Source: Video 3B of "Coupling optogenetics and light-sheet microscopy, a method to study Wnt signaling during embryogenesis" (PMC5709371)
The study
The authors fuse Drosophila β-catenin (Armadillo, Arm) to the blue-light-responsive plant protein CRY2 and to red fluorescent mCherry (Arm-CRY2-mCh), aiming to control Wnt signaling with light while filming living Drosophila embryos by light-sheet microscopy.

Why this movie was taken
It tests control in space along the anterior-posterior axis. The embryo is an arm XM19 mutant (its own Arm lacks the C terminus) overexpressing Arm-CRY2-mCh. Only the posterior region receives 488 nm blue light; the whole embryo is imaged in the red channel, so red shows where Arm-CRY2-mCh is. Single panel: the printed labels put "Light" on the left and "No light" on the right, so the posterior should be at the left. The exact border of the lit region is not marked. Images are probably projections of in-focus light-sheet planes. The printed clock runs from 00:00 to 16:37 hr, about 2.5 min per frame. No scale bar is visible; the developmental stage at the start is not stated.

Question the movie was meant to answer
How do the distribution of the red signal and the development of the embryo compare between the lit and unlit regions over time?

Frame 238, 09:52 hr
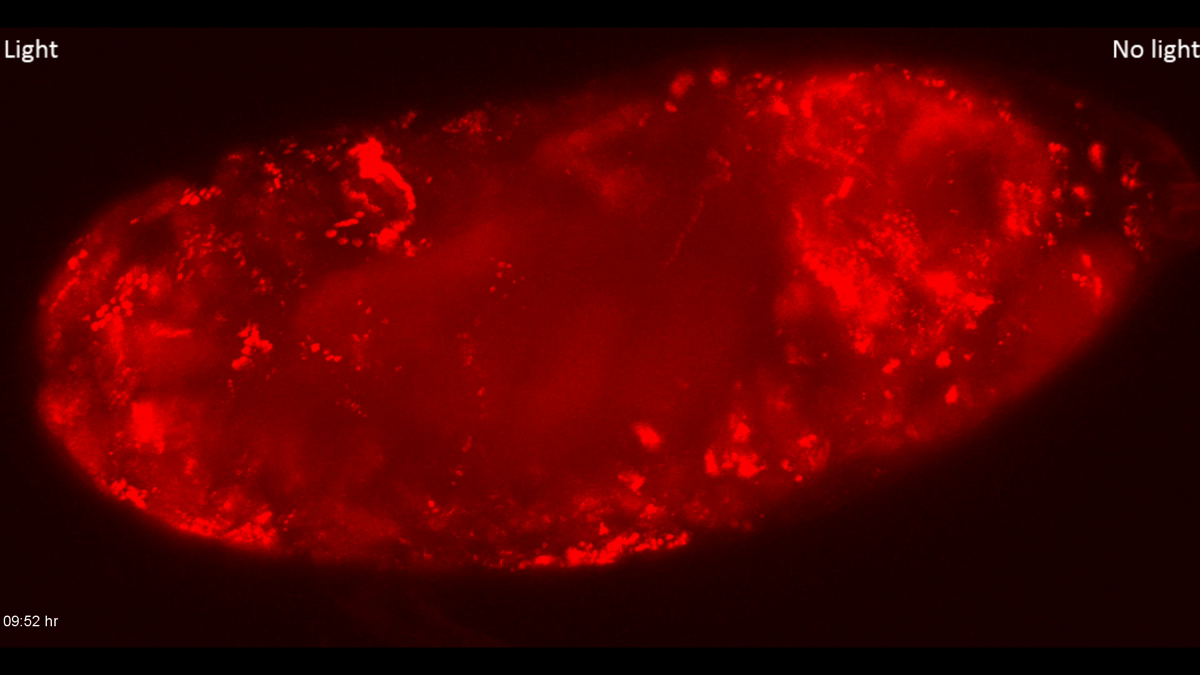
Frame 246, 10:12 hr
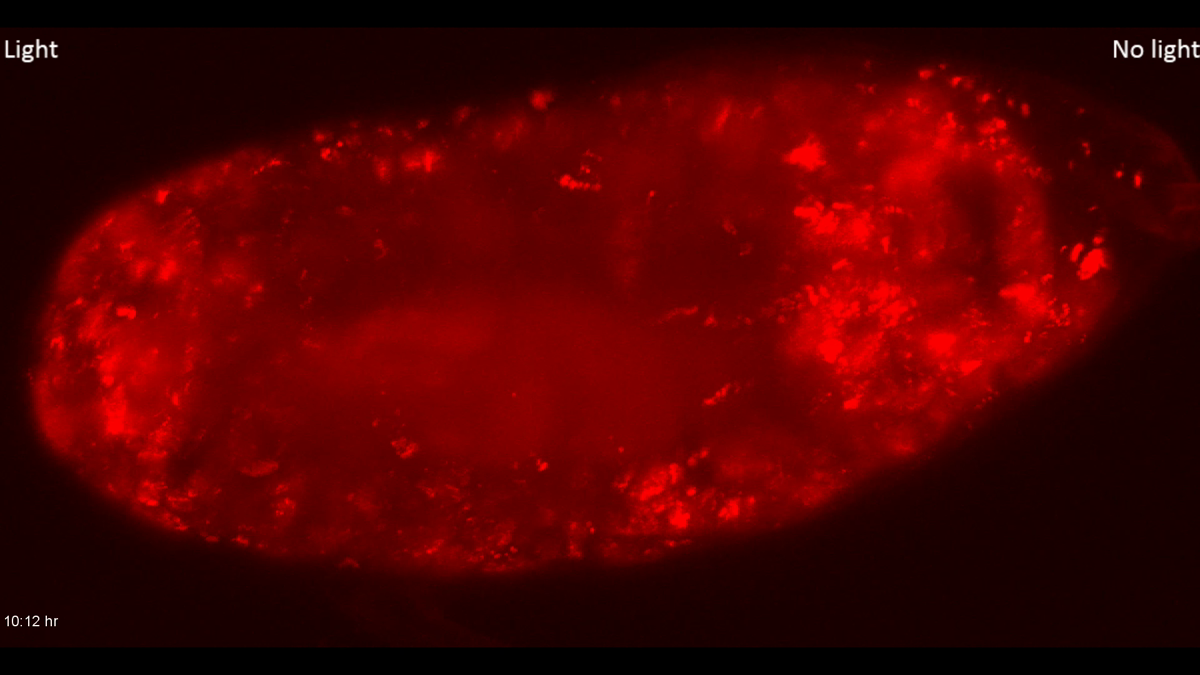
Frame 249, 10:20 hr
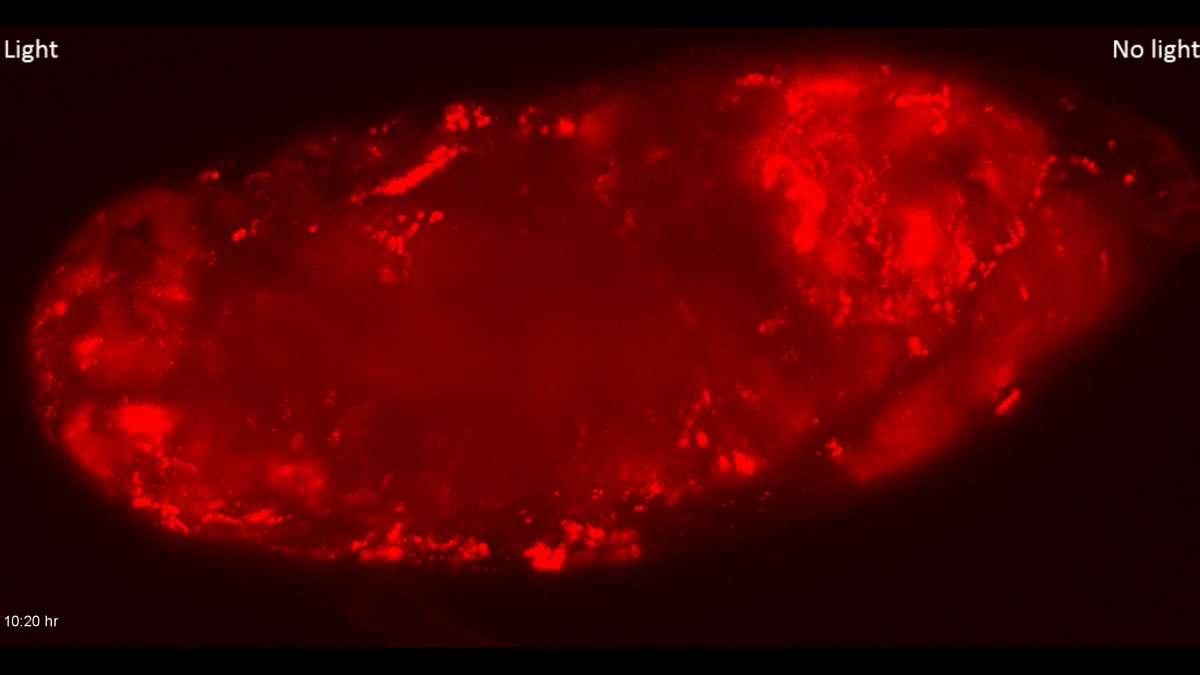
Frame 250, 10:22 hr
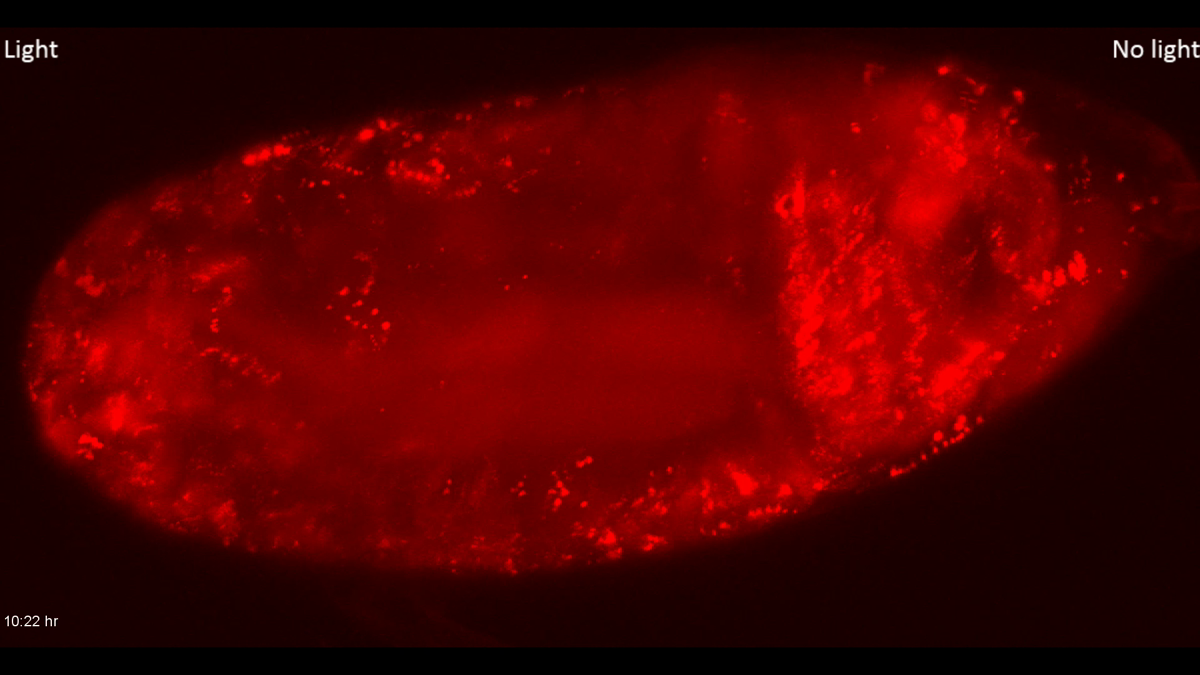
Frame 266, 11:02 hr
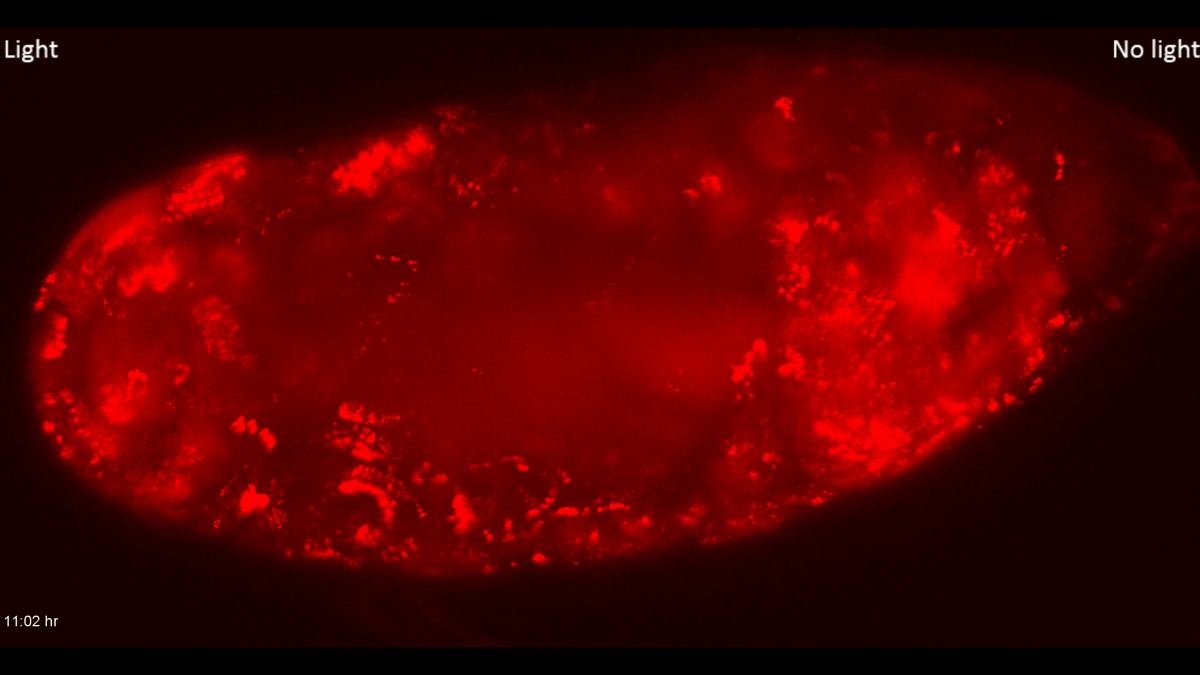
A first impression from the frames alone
Smooth, puncta-free mass outside the head keeps deforming, even after the embryo is nearly still. Seen: a weakly and evenly labelled lobe stands beside the head by about 09:47. From about 11:00 it extends in front of the head, and by 13:00 it is a thick bright arc over the dorsal front. It then parts and rejoins (split around 14:42-15:10, more continuous by 16:07) while head bodies and the head cavity hardly move. Nearly all other labelled tissue carries bright bodies; this mass does not. Inference: it behaves like a soft or fluid compartment, such as extruded yolk or cytoplasm leaking through an anterior or dorsal opening. Uninvoluted head tissue attached out of view is the main alternative. Reshaping beside a still embryo needs a driver: residual gut or pharyngeal pumping, contractile cortex of a yolk-sac remnant, passive flow, or movement through focus.

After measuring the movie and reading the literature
Smooth sac outside head keeps changing shape
In one fly embryo with blue light on its rear part, a smooth sausage-shaped sac, possibly a loop of yolk-filled gut, comes into view outside the head and keeps changing shape for hours after the head has become nearly still.

One embryo, lit only at its rear, carries a smooth sac outside its head late in the movie (1 of 1 embryo; 0 of 4 other movies opened, none under the same light pattern). What the sac is and what moves it cannot be tested here: there are no z-stacks or tissue markers, and my search for a travelling contraction found none.

The observation itself stands. The sac is not seen in frames 226-235 and is seen from frame 236 (09:47) between ventral head and vitelline membrane. A filtered area measure steps up at that frame, but the same box read even higher earlier with head tissue in it, and the sac may have moved into view rather than burst out then. It later lies in front of the head and finally above it as an arc. Early on it is well outlined, with creases dividing it (frames 267-274); the late arc is softer.

It keeps changing while its surroundings quieten. At frames 341-365 its median change is 22.5% per frame, against 1.0-2.9% for three smooth internal bodies, though their blur exaggerates this contrast. Against the in-focus head the wide-box ratio is 4.6. Change maps light up the sac, while elsewhere mainly small puncta change, and the head barely shifts. The reported slow split is really rapid fluctuation: at one threshold 4 of 5 late frames measured were split and one was joined, though the count depends on threshold.

The likeliest reading, about 55%, is a displaced loop of yolk-filled midgut contracting by its own muscle. It resembles smooth bodies inside the trunk and the bending lobes in the gut region of the unlit control, and embryonic midgut muscle can fold the gut within minutes. Against it: no neck is visible, the internal bodies hardly move, no wave was found, and sac and head changes correlate moderately (r = 0.51). Control gut motion was masked by twitching. Extruded yolk without a gut wall, about 25%, is the main rival, and yolk spilling into this space is published (PMC6027880). Attached head tissue remains possible.

The source paper shows only early stills of this experiment (Fig. 3C), calls anterior head involution normal and reports an internal intestine defect (Fig. 2E); it does not describe the sac in what I read. Spilled contents are a known failure. What remains new is the hours of reshaping in this single embryo, whose driver is unknown. z-stacks with gut-muscle and yolk markers would decide.

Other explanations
1) Extruded yolk or yolk-sac remnant without a muscular wall, about 25%. For: smooth glow; yolk pouring into the perivitelline space is published (PMC6027880); no contraction wave found. Against: sausage form with creases that come and go; movement beside a still head. 2) Uninvoluted head tissue, foregut or another organ attached out of view, about 13%. For: head involution defects are a stated result of Wnt block in this system; no z-stack to exclude attachment. Against: late appearance and few puncta compared with adjacent head tissue. 3) Movement through focus, rolling or passive fluid flow as the whole cause, about 6%. For: r = 0.51 with head change; early frames have strong twitching. Against: head stays registered while the sac alone changes. 4) Display, repeat or splice artefact, about 1%: no repeated frames and still surroundings.

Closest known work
Nearest: PMC6027880 (opened, keyword passages). Same: internal contents (yolk) pour into the perivitelline space of a failing Drosophila embryo. Differs: different genetics and dorsal-closure stage; no long-lasting shape-changing sac in the passages read. What is left as new is only the hours-long reshaping of an external sac beside a nearly still head, in one embryo. Others: PMC9275821 (opened, keyword passages), calcium-patterned muscle contractions fold the embryonic midgut, and induced contraction folds it in minutes; gut in place. PMC4978892 (opened, keyword passages), uninvoluted heads and dorsal holes; no external moving sac there. PMC3140500 and PMC9553006: opened by keyword, nothing on gut outside the body. PMC2933646 (not opened, search abstract): larval midgut peristalsis. Source PMC5709371: internal intestine defect only.

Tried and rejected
Periodicity, travelling constriction and exchange between halves: not found; the fixed arc path also lay partly inside the sac's inner edge in the frame plotted, which weakens this negative. Texture as a puncta count: contaminated. Box percentile as sac brightness: dominated by puncta. Threshold area as volume: pieces merge with adjoining tissue. Control gut motion in Video 2A: median 0.194 per 10 min, but the anterior box moved more (0.281), so whole-body twitching hides gut motility there; it gives no evidence for peristalsis. Dating a rupture from the floating dots: rejected, they are seen earlier. A first script failed on import and was rerun.

